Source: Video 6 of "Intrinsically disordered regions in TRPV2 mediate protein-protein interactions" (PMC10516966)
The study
The authors use high-speed atomic force microscopy (HS-AFM) to film single TRPV2 ion channels in membranes, and examine the parts of the protein, mainly the N- and C-terminal regions, that published cryo-EM structures do not resolve. No living cells are filmed: full-length rat TRPV2, a tetramer, was made in yeast, purified, reconstituted into soy polar lipid membranes and laid on mica.

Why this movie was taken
It is one of several close-up recordings of neighbouring channels, taken at a faster rate than the others. Imaging is in buffer (20 mM Hepes, pH 8.0, 150 mM NaCl), with no added ligand stated. The study images the intracellular side of the channels. There is no fluorescent marker: the false colour shows surface height, brighter being higher. Left panel: single frames, with the time in seconds printed. Right panel, labelled ave(s): the same field as a time average over 0.5 s. Recorded at 6 frames/s; the clock runs from 0.00 to 81.60 s. Scale bar 10 nm.

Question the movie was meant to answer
What does the surface between neighbouring TRPV2 channels look like, and does it change over time?

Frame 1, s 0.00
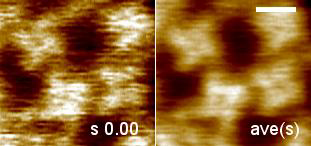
TRPV2 is a cation channel built from four subunits. In each, six transmembrane helices help form a central pore, and the N-terminus folds into six ankyrin repeats. In cryo-EM the four ankyrin domains splay out like a pinwheel on the cytoplasmic face (PMC6794088), forming a four-sided skirt that the probe should be touching here from the intracellular side. In one map of the full-length rat channel the first 73 and last 46 residues gave no density and are probably flexible (PMC4820614). They could therefore extend beyond the skirt and reach adjacent channels, and the recording tests this by following the height of the surface between neighbours.

At the start, at least four channels sit close together, each a raised block roughly 10 nm across, about the size expected of one tetramer's skirt. The two lower channels lie about 13 nm centre to centre and are joined by a surface of intermediate height, while deep gaps, probably exposed lipid, separate other parts of the group. That surface persists in the running average, which blends seven consecutive frames (about 1.1 s) from the one displayed, so something occupies the space for much of that time. It could be mobile termini, though a blunt tip would also fill a narrow cleft. The ragged single-frame outlines may reflect protein motion or scan noise, and one frame shows neither exchange nor gating.

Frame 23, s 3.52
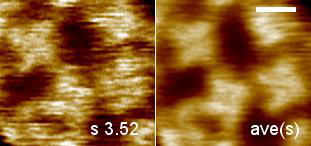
The channels hold their arrangement over these 3.5 s. The same four tetramers remain neighbours around the central deep gap, although a membrane protein diffusing freely in fluid lipid would normally leave a field this small well within that time. Crowding, drag from the mica or contacts between neighbours probably restrain them; this movie cannot say which. The upper left tetramer shows four arms at right angles in the averages, the outline expected of four splayed ankyrin domains, so the probe is resolving single subunits' share of the skirt.

The surface between the lower pair stays at intermediate height in the average. Between the two right-hand channels it flickers from frame to frame, with low streaks at 1.76 and 3.52 s, yet its averaged height hardly changes and stays well above the central gap. Flexible termini moving in and out of the cleft would do this, but the streaks follow the scan lines, so noise or imperfect probe tracking could produce them too. Disordered chains typically rearrange far faster than one frame, so intermediate height may be a blur of many positions. No lasting bridge forms or breaks.

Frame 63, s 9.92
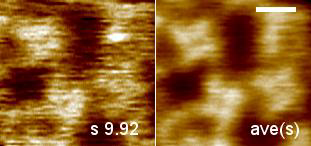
The upper right tetramer changes form while its three neighbours stay put, and late in the interval the lower left tetramer begins to grow a bridge to material beyond it. At 3.52 s the averaged upper right channel was a compact block. By 4.64 s only a narrow ridge beside the central gap stands high, and the rest has sunk to about the level of the cleft below it, so the boundary with the lower right channel fades. The cleft itself rises only for a while, from about 5 to 8 s, and is back near its starting height by about 9 s, so it has not filled lastingly. A tetramer that tilted, lowering one side of its skirt, would look like this; uneven subunit flexing or poorer probe tracking could also do so.

From about 9 s a strip of raised material extends from the lower left skirt, away from the central gap, toward a raised patch at the edge of the field. Flexible termini reaching a neighbour would fit, as would a shifting edge of that neighbour. The strip runs across the scan lines, so it is not a streak.

The upper left tetramer keeps its four arms, and the lower right shows four lobes for much of this time. The bright spot at 9.92 s is brief and probably flicker. The lower pair remains joined as before.

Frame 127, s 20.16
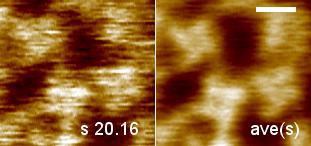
The bridge below the lower left tetramer becomes a lasting connection, while all four channels keep their places. It stays raised in the averages for the whole ten seconds, roughly 4 nm wide and several nanometres long, running from the skirt to raised material at the field edge, probably another channel. The gaps beside the upper left and upper right channels stay deep throughout, so general tip broadening does not explain its growth. Flexible termini extending from one or both skirts would fit its position and size; a protruding edge of the neighbour, or a separate molecule lodged there, would too.

The upper right channel has not regained its compact block. Its averaged top evens out around 16.8 to 18.4 s, then again stands highest along the ridge by the central gap. This back-and-forth suggests a tetramer rocking or flexing about a tilted position, though variable probe tracking remains possible. The cleft between the right-hand channels stays at the intermediate height it had at the outset, with low streaks in single frames at 18.40 and 20.16 s.

The lower right tetramer loses its four-lobed outline from about 11 s, becoming a plainer block, whereas the upper left keeps four arms. Subunits can evidently change form in one channel while a neighbour a few nanometres away does not.

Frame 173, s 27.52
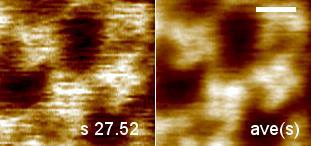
The bridge below the lower left tetramer reaches its greatest height, and the lower right tetramer shifts toward the upper right. Between about 21 and 25 s the bridge stands nearly as high as the skirt it grows from, so material is densely or steadily present there; termini crowding into the space would fit, as would a neighbour's edge rising. It weakens around 26.5 s and partly recovers by 27.52 s.

The upper right tetramer moves its highest part from the ridge beside the central gap to its far side. Its top is more even at 21.44 s; by 22.56 s the height lies mostly along the outer edge, where it broadly stays. Rocking toward the opposite side would produce this; uneven flexing or changing probe contact could also do so. The cleft below it sinks over the same seconds, though not to the depth of the central gap.

Between about 26.0 and 27.3 s the raised body of the lower right tetramer moves some 2 nm toward the upper right channel, and that cleft begins to fill again. The lower left channel does not follow, so the channel itself shifted, tilted or redistributed its height. The neck between the lower pair peaks near 26.5 s, about two-thirds of the way from the gap floor to the channel tops, and then eases. The gap between the left-hand channels widens modestly around 24 s.

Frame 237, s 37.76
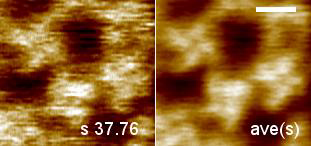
The bridge below the lower left tetramer is lost, about 19 s after it formed. It is still present at 28.2 s, sinks through 28.5 s and has fallen to the level of the surrounding cleft by about 29 s, where it stays. The field does not jump then, and the neighbouring gaps look much the same, so this is a local loss of material or height: termini withdrawing, or the neighbour's edge pulling away. A short stub remains at the skirt where the bridge joined it and gives the tetramer a tapered outline at 30.88 and 37.76 s. The taper may therefore be protruding material rather than a change of the whole skirt; the outline looks squarer at 29.28 and 34.40 s.

The lower right tetramer keeps its position nearer the upper right channel and regains a four-lobed outline, clearest around 36 s, so its plainer form was reversible. The upper left keeps four arms with a shallow dip at their centre, near where the pore axis should run; this says nothing about gating. The upper right remains mostly at intermediate height, highest near its outer edges.

The lower pair stays joined by a neck dipping below both skirts but never opening to the depth of the central gap. One link thus broke while another, a few nanometres away, persisted.

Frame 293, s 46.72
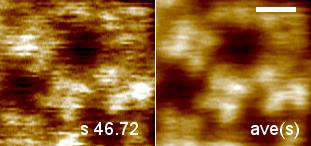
The four channels hold a steady state for about 8.8 s, then the whole group changes surface form within a single frame interval, between 46.56 and 46.72 s. Until then the lower right tetramer shows four lobes around a shallow dip, a clear fourfold skirt, and the upper left keeps its four arms. At 46.72 s both lose that form. The raised body of the lower right moves about 4 nm away from the upper right channel, leaving one lobe beside the central gap and a higher pair along its far, lower side. The upper left narrows to one high patch. The lower left changes much less, and the deep gaps keep roughly their places. The new forms last through the average, so this is more than flicker.

A simple offset of the scan does not account for it, because the channels change by different amounts. A tilt or lateral jump of the lower right channel, reversing its earlier move toward the upper right, would fit, and tightly packed neighbours could be pushed together. A sudden change of the probe remains just as plausible, since everything switches at once; a bright spot at the lower right channel's outer edge in the last frame before the change may be a particle the probe met.

The neck persists at intermediate height, so the link survives.

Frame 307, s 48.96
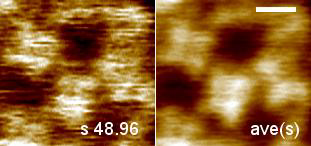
The lower left tetramer regains its tapered form, while its lower right neighbour begins to move back toward where it was. At 46.72 s the averaged lower left skirt showed separate high lobes and a shortened stub; the lobes merge by about 48.16 s into a wedge, broad beside the central gap, and by 48.96 s the height is greatest toward the narrow end. A four-sided skirt tilted so that one corner lifts could look like this, as could termini gathering at the old bridge site, uneven subunit flexing or changing probe contact.

The upper left channel meanwhile spreads from one high patch into a lower, more even block, without recovering clear arms. These opposite changes argue against a uniform height offset, though not against a change in the probe. The lower right channel keeps its two-part outline, its lobe beside the central gap fading around 48.16 s and returning, so its new form was not momentary; from about 48.5 s its raised body starts to shift back toward the upper right channel.

Between the lower pair, the neck stays at intermediate height on the side nearest the central gap, while the cleft beyond stays lower: the link persists as its neighbours reshape.

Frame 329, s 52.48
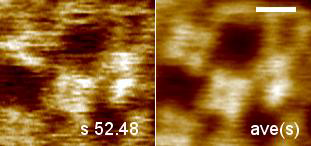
The lower right tetramer moves back about 3 nm and redistributes its height, while its neighbours hold their places. Its two high lobes lie obliquely at 48.96 s. Mostly between 49.60 and 50.72 s, the lobe by the central gap shifts away from the lower left channel and the other shifts toward it, until they stand one above the other, 6 to 7 nm apart. A skirt that turned partway about its axis would look like this. However, the two lobes now stand within about 2 nm of where one opposite pair stood when the tetramer was four-lobed, at the same spacing, so one pair of opposite subunits standing high while the other pair lies low fits at least as well. The neighbours do not turn with it, so scan distortion is an unlikely sole cause. By 52.48 s the lobe nearer the central gap is lower, so some tilting probably accompanies the change.

The lower left tetramer stays tapered until 51.84 s, then becomes squarer by 52.48 s. The neck between the pair persists at intermediate height, strengthening briefly near 50 s, just as the lower right channel is moving. The link thus tolerates rearrangement on both sides. If mobile termini form it, their flexibility would allow this.

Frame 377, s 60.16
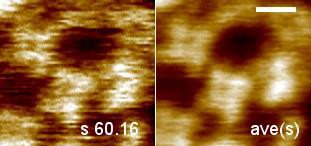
The lower right tetramer evens out its surface while all four channels hold their places. At 52.48 s its lobe away from the central gap stood highest. The lobe beside the gap gains height through 56.32 and 57.60 s, the two are nearly equal by 58.88 s, and by 60.16 s the average shows one continuous elongated ridge. They keep their one-above-the-other orientation, so this looks more like a relaxing tilt than further turning. Flexing subunits, or termini settling between the lobes, could also fill the dip. The upper left tetramer again shows four arms near 60 s, so the probe still resolves a fourfold skirt, and the lower right's elongated form is not simply a blunted tip.

The lower left tetramer returns to its tapered form by 53.76 s and broadly keeps it, its broad part showing a shallow central dip around 58 to 59 s. The pair's neck stays at intermediate height throughout, so the link does not require one fixed skirt posture.

A strip also joins the left-hand channels between two deep gaps. It is highest around 55 to 59 s and sinks again by 60 s, so this contact fluctuates; mobile termini could span it, but skirts leaning together could produce it too.

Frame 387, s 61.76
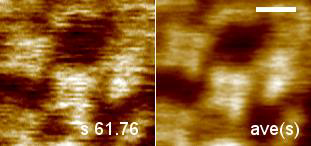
The four tetramers keep their places and the links between them persist, while a smaller cleft beside the lower left channel fills. At 60.16 s a low pocket lies between that channel's narrow end and the raised material at the lower left edge of the field, probably part of another channel. From about 61.3 s single frames show the pocket rising toward intermediate height. It is low again in the single frame at 61.76 s, but one frame alone may be noise, so this is no evidence that the filling reversed. Mobile termini moving into the space would fit, as would slight leaning of the skirt or uneven probe tracking.

The lower right tetramer keeps its elongated ridge, but its end away from the central gap narrows and loses height, continuing the evening-out noted at 60.16 s. The lower left stays tapered, its broad part still resolved into lobes around a shallow dip. Their neck remains at intermediate height near the central gap, with the cleft beyond it low, so the link again outlasts changes in skirt shape.

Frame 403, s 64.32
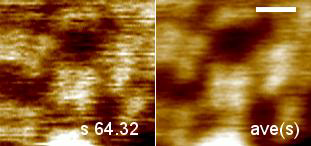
A tall body rises into view at the edge of the field just beyond the lower left tetramer, which loses its tapered end and becomes squarer. The averages show the body growing gradually from about 62.2 s and standing well above the channels by 64.32 s. It appears where the foot of the earlier bridge stood, and a strip of intermediate height now joins it to the shortened skirt, so a weak link re-forms at the same place. The two changes could be connected, with an arriving or tilting neighbour pressing on the skirt or taking up its termini. However, the tetramer has squared up before, and only the body's edge is visible, so it could be another channel, a protein aggregate or loosely attached material. Scan drift alone is unlikely, because the central gap stays nearly in place.

The lower right tetramer keeps its ridge. Beyond it, a small raised patch strengthens and joins it at intermediate height, closing off one side of the deep cleft. Mobile termini could make this contact, as could tip broadening. The neck between the lower pair persists.

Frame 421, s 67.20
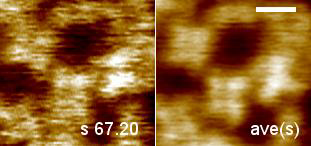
The lower left tetramer regains its tapered form as the tall body beside it withdraws. In the averages the body shrinks steadily from about 64.8 s and is gone from the field edge by 67.20 s. The skirt is still square at 65.28 s, extends its narrow end again from about 65.76 s and is clearly tapered by 66.24 s. This reversal strengthens the idea that the body pressed on the skirt or its termini, but the tetramer has also switched shape without it, so coincidence remains possible. The body's few-second visit suits loosely attached material or a tilting neighbour more than a fixed channel.

The lower right tetramer first gains height at its end away from the central gap, then broadens outward by 67.20 s, perhaps another tilt. The upper left becomes a compact square, while the central gap rounds off as its arm toward the upper right channel fills. The low strip between the left-hand channels and the neck between the lower pair both persist, so these links again outlast changes in the skirts.

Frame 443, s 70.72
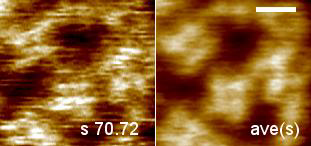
The upper left tetramer changes posture while all four channels keep their places. Its averaged skirt is an even square at 67.20 s and then resolves into a ring of lobes around a central dip, clearest from about 68 to 69.6 s, as if its four ankyrin domains stood level around the pore axis. It then changes by 70.72 s into a larger, slanted block highest toward its outer side. A skirt that turned slightly and tilted would look like this, as would termini shifting at its edges. The lower left tetramer broadens from its taper to a squarer block by 70.72 s, this time with the tall body gone from beyond its tip, which weakens the idea that the body caused the earlier squaring. The lower right again shows two lobes, and its far end joins the small raised patch beyond, as at 64.32 s.

The links now thin without clearly breaking: the strip between the left-hand channels, high at 69.6 s, sinks by about 71 s, and the deep cleft cuts farther up between the lower pair, leaving the neck only near the central gap. Mobile termini withdrawing would fit, but because so much changes together after 70.08 s, altered probe contact remains equally plausible.

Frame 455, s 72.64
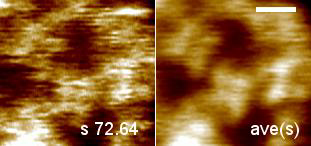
The upper left tetramer loses height while the link to its lower left neighbour recovers. Its averaged block sinks after 70.72 s, and from about 71.4 s intermediate-height material extends from its near edge toward the lower left channel, forming a continuous strip between the two deep gaps by 72.64 s. The earlier thinning was therefore partly reversed. Mobile termini returning to the space would fit, as would the skirt leaning toward its neighbour; probe contact could also vary.

The lower left tetramer goes from square back to its tapered form by about 72.0 s. Meanwhile the raised material at the lower left corner of the field, probably another channel, climbs into a tall body, about 10 nm from where the earlier body stood. It could be a neighbour tilting up, or loose material that has moved there along the field edge; only its near side is visible. The space beyond the lower left tetramer's tip, where the earlier body and bridge stood, is now low.

The lower right tetramer merges its two lobes into a slanted ridge, and its contact with the small patch beyond it is lost as the patch fades and the deep cleft spreads beneath the skirt. That link is transient, whereas the neck between the lower pair persists at intermediate height.

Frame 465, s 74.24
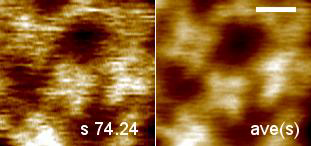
The lower left tetramer shifts from its taper toward a squarer form with two raised parts, while its link to the upper left channel thickens. In the averages its skirt is a wedge until about 73.4 s. Its narrow end then fills out, and by 74.24 s a high lobe there sits beside the upper part. Subunits lifting at that end would fit, as would a tilt or mobile termini gathering there. The tall body at the lower left corner stands throughout, several nanometres from this skirt with a lower cleft between them, so the reshaping does not follow its height.

The gap between the left-hand channels loses its pointed arm as the strip above it broadens, and raised material closes its outer side. The central gap instead becomes deeper and more sharply bounded. Termini could be filling one space selectively, though small skirt movements or changed probe contact remain possible.

The lower right tetramer's slanted ridge becomes more upright as its part near the central gap rises, perhaps a slight turn or tilt. The neck between the lower pair stays at intermediate height.

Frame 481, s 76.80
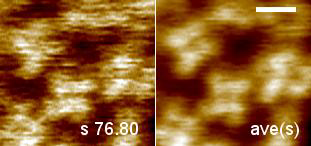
The upper left tetramer rises out of a diffuse, intermediate-height surface while its lower left neighbour resolves into two parallel ridges. In the averages the upper left skirt gains height mainly after 75.5 s, and by 76.80 s it forms a slanted block tapering toward the gap between the left-hand channels. Its strip to the lower left channel thins and sinks, and the outer side of that gap reopens, so the filling at 74.24 s was transient. A skirt tilting back up while mobile termini leave the cleft would fit, though a sharper or steadier probe contact could do the same.

The lower left tetramer's ridges, about 5 nm apart and clear from roughly 75 s, probably represent pairs of subunits: the skirt again approaches a four-lobed square with a dip in the middle. The lower right tetramer's ridge divides into two lobes by 76.0 s and joins raised material on its outer side, perhaps through flexing.

The tall body at the lower left corner recedes and a deep cleft opens between it and the lower left skirt, which does not taper in response. The lower pair's neck stays at intermediate height.

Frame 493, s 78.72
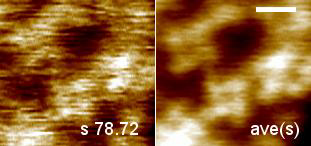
The lower left tetramer keeps its two ridges, though the groove between them shallows, while the channels on either side of it change height in opposite directions. Its averaged skirt becomes a squarer block by about 78.08 s, and by 78.72 s the dip in its middle is about two-thirds as deep as near 76 to 77 s. The four-lobed form is therefore softened, not lost. Flexing subunits or termini partly filling the groove would fit.

The upper left tetramer sinks back toward a diffuse, intermediate surface from about 77.4 s, and the lower right rises most at its lobe beside the central gap, mainly after 78 s. Separate tilts could explain these changes, but because the tall body at the lower left corner also rises again, a shift in probe contact or background levelling is equally plausible.

Material at intermediate height now joins the lower left skirt to that body across what was a deep cleft at 76.80 s, a new link on that side. Termini reaching across would fit, as would the two edges leaning together. The small patch beyond the lower right fades and its cleft deepens again. The central gap stays deep, and the lower pair's neck persists.

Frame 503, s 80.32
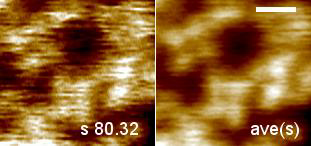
The lower left tetramer moves back toward its tapered posture while its lower right neighbour shifts height from one lobe to the other, and all four channels keep their places. In the averages the lower left skirt is a square block, highest at its end away from the central gap, through about 79.5 s. That end then loses height and narrows, leaving a wedge broadest beside the central gap by 80.32 s, with the groove across it still visible. The lower right's far lobe overtakes the one beside the gap by about 79.8 s, and the two end nearly equal, roughly 6 to 7 nm apart. Tilting skirts or flexing subunits would fit both changes. The upper right tetramer gains height along its outer edge, mainly between about 78.7 and 79.7 s, and has partly sunk back by 80.32 s.

The tall body at the lower left corner sinks from about 79.5 s and its crest moves outward along the field edge, away from these channels. The taper and this retreat happen together, but a shared probe change or coincidence is as likely as contact.

Between the lower pair, the cleft cuts farther toward the central gap, while the neck beside it stays at intermediate height. Mobile termini may be retreating into that narrower link, although the reshaped skirts alone could open the cleft.

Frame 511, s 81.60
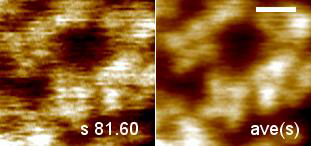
The upper right tetramer gains height along its outer edge in the last moments, a second rise after the one near 79 to 80 s, while all four channels keep their places to the end of the recording. It returns to the lopsided posture seen from about 22.5 s. A rocking skirt would fit, as would uneven subunit flexing or a probe change. The lower right tetramer keeps its two lobes, the one beside the central gap broadening outward. The lower left stays broadly wedge-shaped with a more even top, although the tall body at the lower left corner rises modestly again, which argues against a tight tie between them.

The gap between the left-hand channels shallows on its lower side, perhaps as mobile termini or skirt edges fill it. The lower pair's neck remains at intermediate height. Over 81.6 s, then, the surface between channels keeps changing while one link persists: the neck never opened, whereas the bridge below the lower left channel formed, lasted about 19 s and was lost. Flexible termini could produce both, but height alone cannot separate them from tilting skirts or a neighbour's moving edge, nor show binding.

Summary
TRPV2 is a tetrameric cation channel whose ankyrin repeats probably form the raised, four-sided cytoplasmic skirts touched here from the intracellular side. Flexible N- and C-terminal stretches, largely unresolved by cryo-EM, could reach into the spaces between skirts. Four neighbouring tetramers kept their neighbours for 81.6 s around a deep central gap, probably exposed lipid, although the raised body of the lower right one shifted by 2 to 4 nm more than once.

Their surfaces kept changing. The upper left showed four arms, as expected of a pinwheel of ankyrin domains, until 46.56 s and intermittently afterwards. The lower right was four-lobed at about 3 to 10 s and 28 to 46 s, then lost that form within one frame and stayed two-lobed or ridge-like. The upper right lost its compact block by 4.64 s and was highest along its outer edge from about 22.5 s. The lower left grew a bridge to material beyond it from about 9 s, lost it near 28.5 s, and kept a tapered stub there for much of the next half minute. Tilting skirts, flexing subunits, moving termini or changing probe contact could explain these changes; probe change is a strong candidate for the abrupt switch at 46.7 s. No gating was visible.

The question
The movie answers partly. The surface between neighbours is uneven: deep gaps remain beside narrower spaces at intermediate height, and these change over time. The neck between the lower pair stayed well above the gap floor and below the channel tops throughout. The bridge below the lower left channel, about 4 nm wide, formed, rose nearly to skirt height at 21 to 25 s and broke by 29 s. The strip between the left-hand channels was high near 55 to 59 s and at 69.6 s, thinned by 71 s, partly recovered by 72.64 s and thinned again by 76.80 s. The cleft between the right-hand channels was at intermediate height from the start and fluctuated without reaching gap depth. So some connections last and others form and break within seconds. What the material is remains unsettled: mobile termini fit, but leaning skirts, a neighbour's moving edge or, for the steady neck, a blunt tip could also fill narrow spaces, and height cannot show binding. The average blends about 1.1 s, so faster motion is blurred.

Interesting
First, the bridge at 9 to 28.5 s is the clearest change between channels. It ran across the scan lines and came and went while nearby gaps stayed deep, so I am confident that it was a real local change in height and unsure what it was made of. The taper of the lower left skirt at 30.88, 37.76 and 48.96 s sits where the bridge had joined, so it may be leftover protruding material. Truncating each terminus and counting such bridges would test this.

Second, the lower pair's neck survives large skirt changes and even the 46.7 s switch, which could mean flexible tethers hold neighbours together. The persistence is clear; tethering is a guess, because crowding or mica drag could immobilise the channels and tip broadening could raise the neck. Comparing neck height and mobility after truncation, with different tips and at lower protein density, would separate these.

Third, the lower right tetramer goes from four lobes to two after 46.7 s, and by 50.7 s the two match one opposite pair of the earlier four in spacing and, within 2 nm, in place. That could be a two-fold arrangement of the ankyrin domains. Cryo-EM of an agonist-bound engineered rabbit TRPV2 found opposite ankyrin pairs in different planes (PMC6544438), but full-length rat TRPV2 in nanodiscs stayed fourfold (PMC6794088) and no ligand is stated here. The upper left still showed four arms near 60 s, so a blunted tip alone is unlikely. My confidence in the two-fold reading is low; comparing trace with retrace and classifying many channels would test it.

